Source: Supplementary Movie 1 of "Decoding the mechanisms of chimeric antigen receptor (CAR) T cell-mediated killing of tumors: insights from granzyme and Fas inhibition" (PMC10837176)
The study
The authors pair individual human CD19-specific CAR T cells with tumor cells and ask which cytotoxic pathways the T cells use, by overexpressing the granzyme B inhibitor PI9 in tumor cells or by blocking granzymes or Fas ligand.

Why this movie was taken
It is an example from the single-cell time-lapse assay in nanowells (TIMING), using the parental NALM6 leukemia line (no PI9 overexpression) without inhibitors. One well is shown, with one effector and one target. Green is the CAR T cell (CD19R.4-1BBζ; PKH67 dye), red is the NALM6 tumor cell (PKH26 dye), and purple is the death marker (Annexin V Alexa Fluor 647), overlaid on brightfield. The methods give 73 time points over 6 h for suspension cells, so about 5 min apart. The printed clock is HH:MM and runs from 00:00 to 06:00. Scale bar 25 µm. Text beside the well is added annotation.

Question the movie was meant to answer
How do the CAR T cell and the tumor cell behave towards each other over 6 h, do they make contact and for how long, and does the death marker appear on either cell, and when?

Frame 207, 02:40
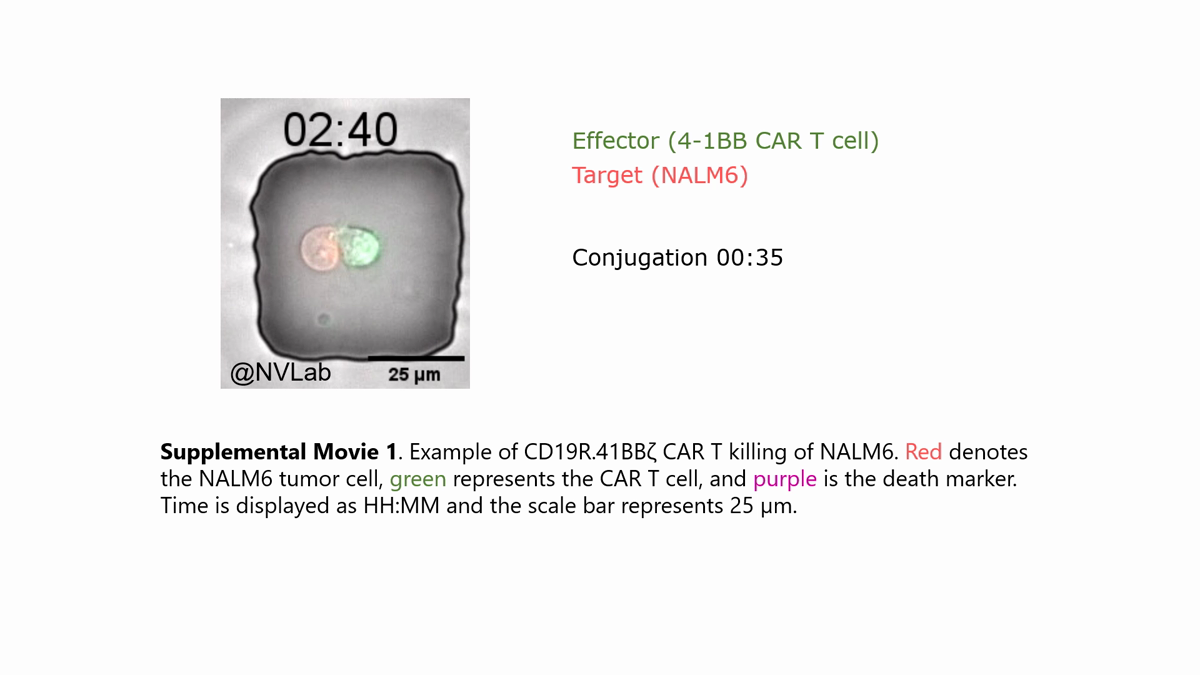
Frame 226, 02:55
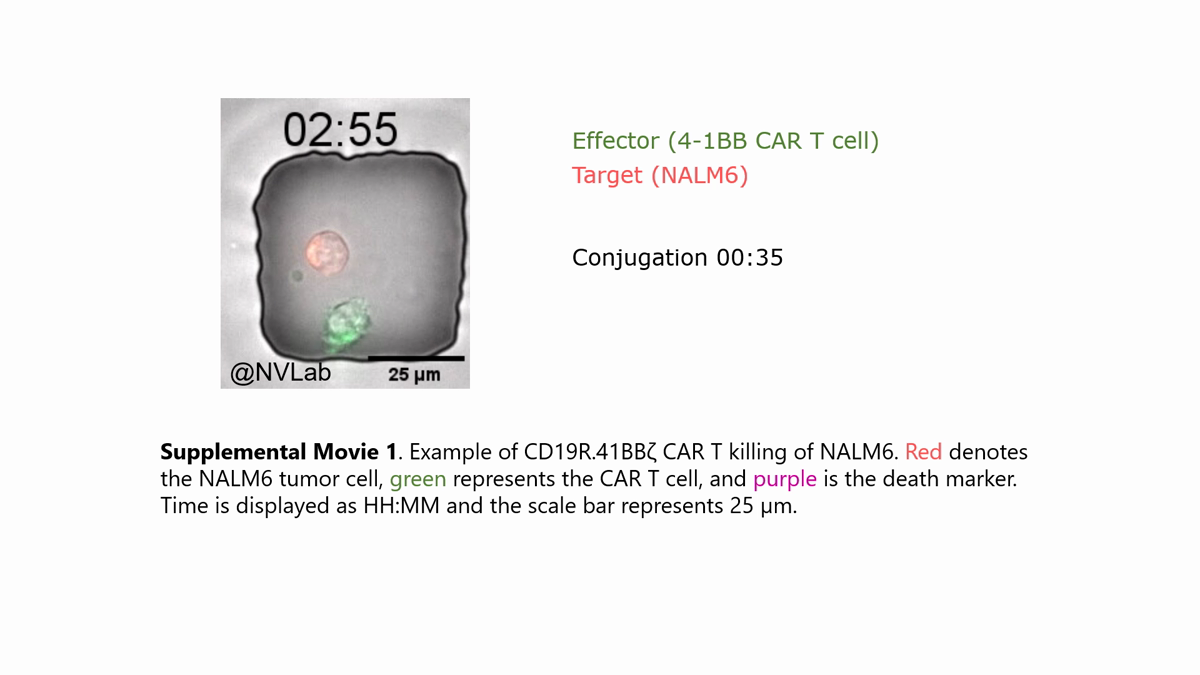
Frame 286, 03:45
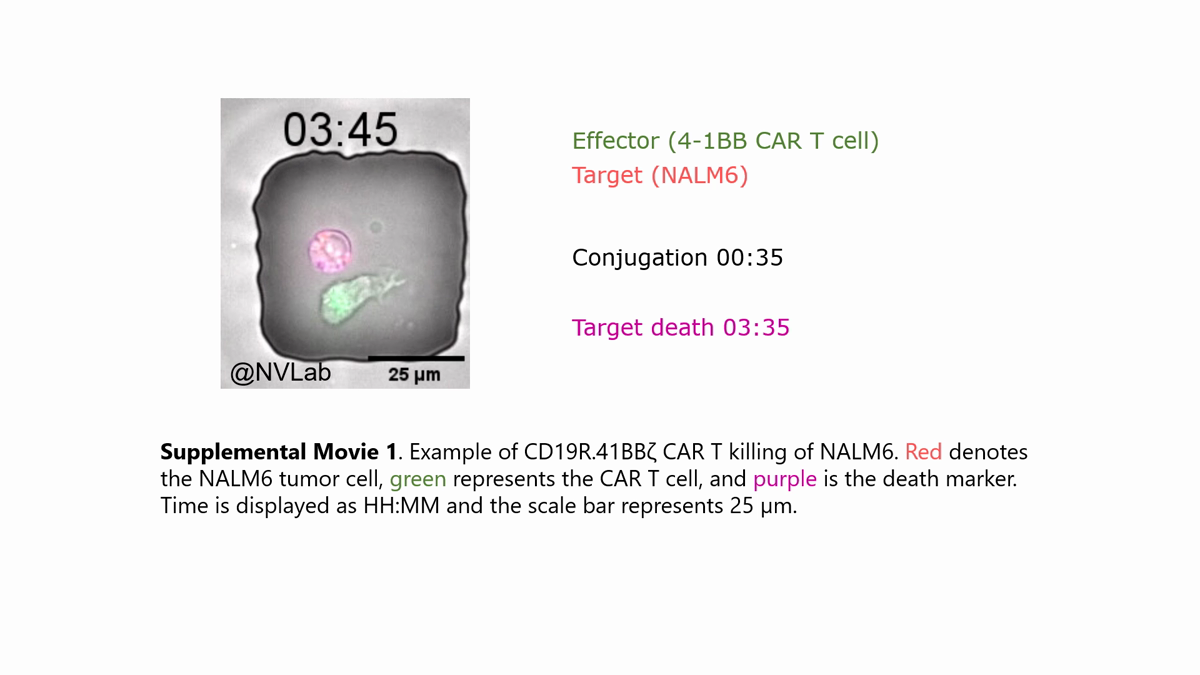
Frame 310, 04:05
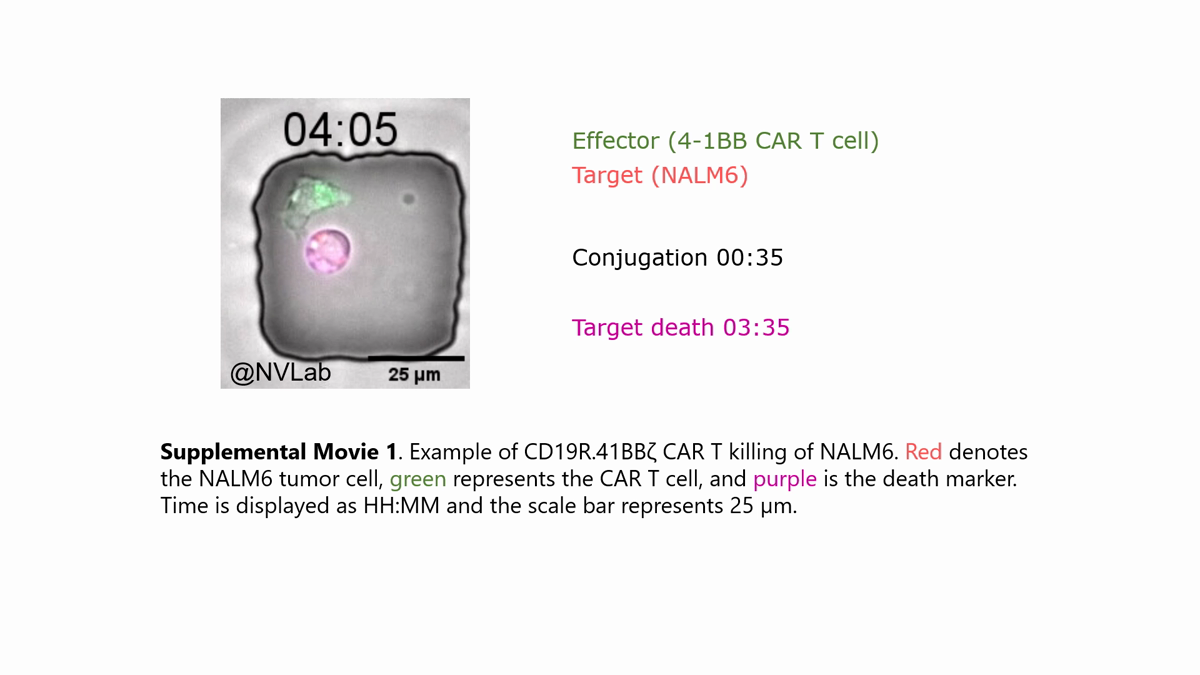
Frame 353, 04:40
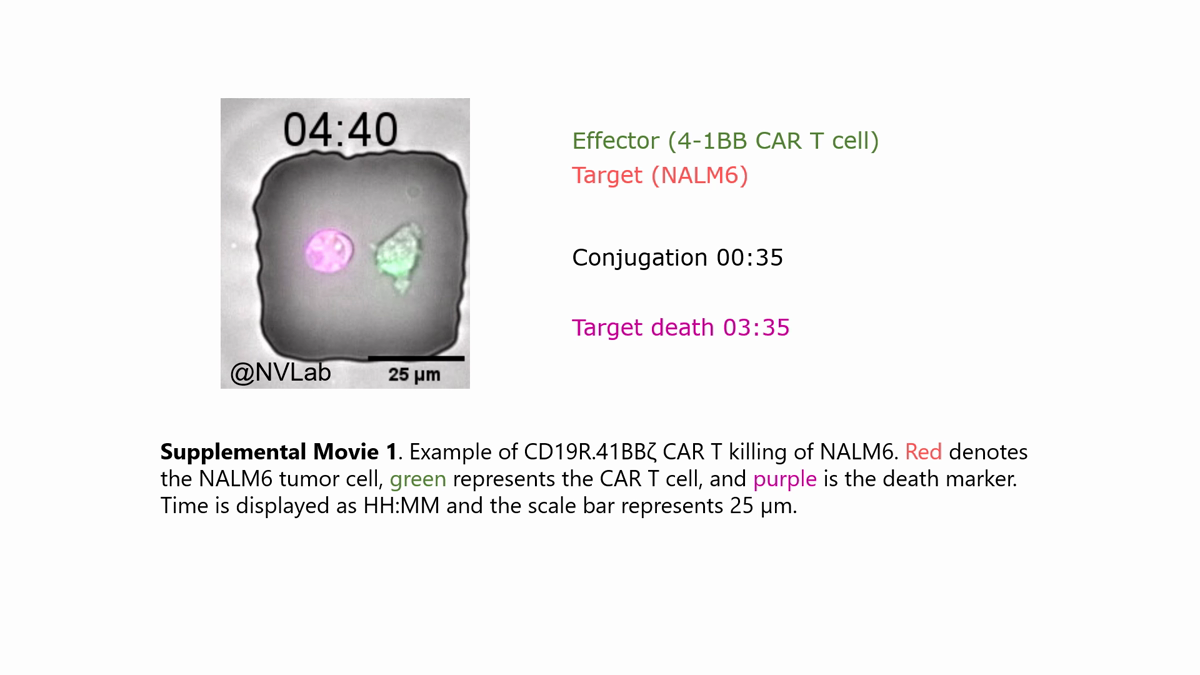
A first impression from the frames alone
Membrane patch, blebs and first Annexin V appear in sequence on roughly the same side of the target. Seen: around release, PKH26 becomes concentrated on one side of a still round NALM6 cell (02:55-03:00). Blebs crowd roughly that side at 03:10, and early Annexin V is stronger on the T-cell-facing side (03:30-03:45). Inference: the last contact may leave a local lesion, such as membrane repair, cortical weakening or local calcium entry, that sets where apoptotic blebbing and phosphatidylserine exposure begin. Established knowledge: perforin damage triggers calcium-dependent membrane repair, and weak cortex favours blebs. The notes describe each step but do not propose a spatial memory of the synapse. Target rotation and the gaps between samples make the alignment uncertain.

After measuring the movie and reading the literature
Dying tumour cell's lopsided changes do not line up
In one leukaemia cell filmed after a CAR T cell let go, dye gathered on one side and blebs formed on roughly that side while a thin thread still seemed to join the two cells, but the death marker was strongest about a quarter-turn away where the T cell had returned, so one lasting "scar" of the contact is not shown.

What cannot be tested comes first: this is one target cell, without raw channels, a surface marker for rotation, a nuclear dye, or any perforin or calcium readout. No cause can be shown.

The first reader saw dye gathering, blebs and Annexin V in turn on roughly one side of a leukaemia cell after a CAR T cell let go, and suggested a scar of the synapse.

The single events are real. PKH26 is concentrated left at 02:50-03:05 (4 of 4 time points; dipole amplitude 0.09-0.14, against 0.04-0.08 before contact). Blebs then crowd left and lower left, by eye, opposite a dense round body. Annexin V is about twice as bright at the bottom as at the top at 03:20-03:45, and in 6 of 6 time points lies within 54 deg of the T cell, as the reader said.

The common side fails. Cap and Annexin differ by about 80-105 deg. The cap is 75 deg from the last contact, does not face the T cell at 02:55-03:00 (near/far 0.91), though it partly does at 03:05 (1.21), and has nearly faded before Annexin rises. It was not new at release: at 01:35-02:50 it loosely followed the T cell (mean cosine 0.49, n=16, window chosen afterwards), but not in the first hour (0.04, n=12); overall 0.30 (n=28).

The reader missed an apparent thread between the cells at 03:10-03:15 and the T cell's return to 0-2 pixels at 03:20-03:30, just as Annexin rises on that side. Between 03:15 and 03:20 the dye pattern also fits a 50 deg turn (correlation 0.42; -0.02 without). The cell re-rounded then, so this may be reshaping. If real, it cuts the mismatch to roughly 25-75 deg: it breaks the reader's alignment in the image but leaves spatial memory possible.

None of 3 other movies shows the sequence. Only Movie 2 uses the same tumour line, and its colours are confounded, so the negative is weak.

I favour, at about 50%, separate ordinary asymmetries: a dye-rich pole, blebbing from the side opposite the nucleus, and Annexin beginning near the thread and return site. The nucleus and pulling are inferred, and blebbing began before the thread is clear.

The figures and supplement text read report contact and death timing only. Target repair at the contact, perforin-driven PS exposure and target polarity towards NK cells are known. What is left is a one-cell description whose directions disagree; interest is low.

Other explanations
1. Lesion left by the synapse sets blebs and PS exposure (reader): about 12%. For: cap and blebs share the left; early Annexin faces the T cell (6 of 6 time points); a 50 deg turn leaves about 25-55 deg between cap and Annexin, or about 50-75 deg at 03:20 if all fitted turns from 03:00 (net +15 to +40) are summed. Against: contact moved round the target for over 2 h, so no single site; cap off the last contact by 75 deg and faded before Annexin; 0 of 3 repeats; no perforin or calcium readout.
2. Thread or second contact sets the Annexin side: about 20%. For: T cell at -99 to -128 deg at 03:20-03:30, Annexin at -74 to -79. Against: offsets of 26-54 deg; Annexin stays low (-89, -97) after the T cell moves to 0 and 18 deg (though a fixed early site would do that); one event.
3. Display, registration or focus artefact: about 10%. For: compressed overlay, uneven background. Against: green bias runs the other way; Annexin asymmetry fades (0.10 to 0.03), unlike a fixed offset.
4. Unidentified or chance alignment: about 8%.

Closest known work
Nearest: PMC9288431 (opened), commentary on Ritter 2022: ESCRT repair proteins gather on the target at the T-cell contact. Same: local target response at the synapse. Differs: murine OT-1 system, ESCRT markers, no bleb or Annexin angles.
PMC3171411 (opened in part): perforin and CD8 T cells cause rapid PS flip-flop on targets. Same: Annexin on attacked targets. Differs: no synapse-side map in passages read; here Annexin is late (about 165 min after first contact).
PMC11458426 (opened in part): cancer-cell actin and multivesicular bodies polarise to the NK synapse. Same: target-side polarity. Differs: NK cells, breast/melanoma.
PMC9947010 (abstract only): molecules in apoptotic blebs, no killer cell.
Left as new: only a one-cell record of cap, bleb and Annexin directions, which do not agree.

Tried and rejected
R-G target mask clipped pixels under the T cell and gave a stronger cap-follows-T result (0.77, n=18); unclipped mask gave 0.30 (n=28), which I use. Annexin following the T cell throughout: mean cosine 0.13 (n=25, permutation p=0.024), so not a general rule, though all 6 early points agree. PKH-T cosine was also high before contact (0.92, n=8, p=0.07): both simply pointed down, which shows how slow directions mislead. Splicing: steps are regular, about 6 file frames. A check failed (memory). Not run: bleb centroid, nucleus position, rotation null. Ten searches used; a blank does not prove absence.

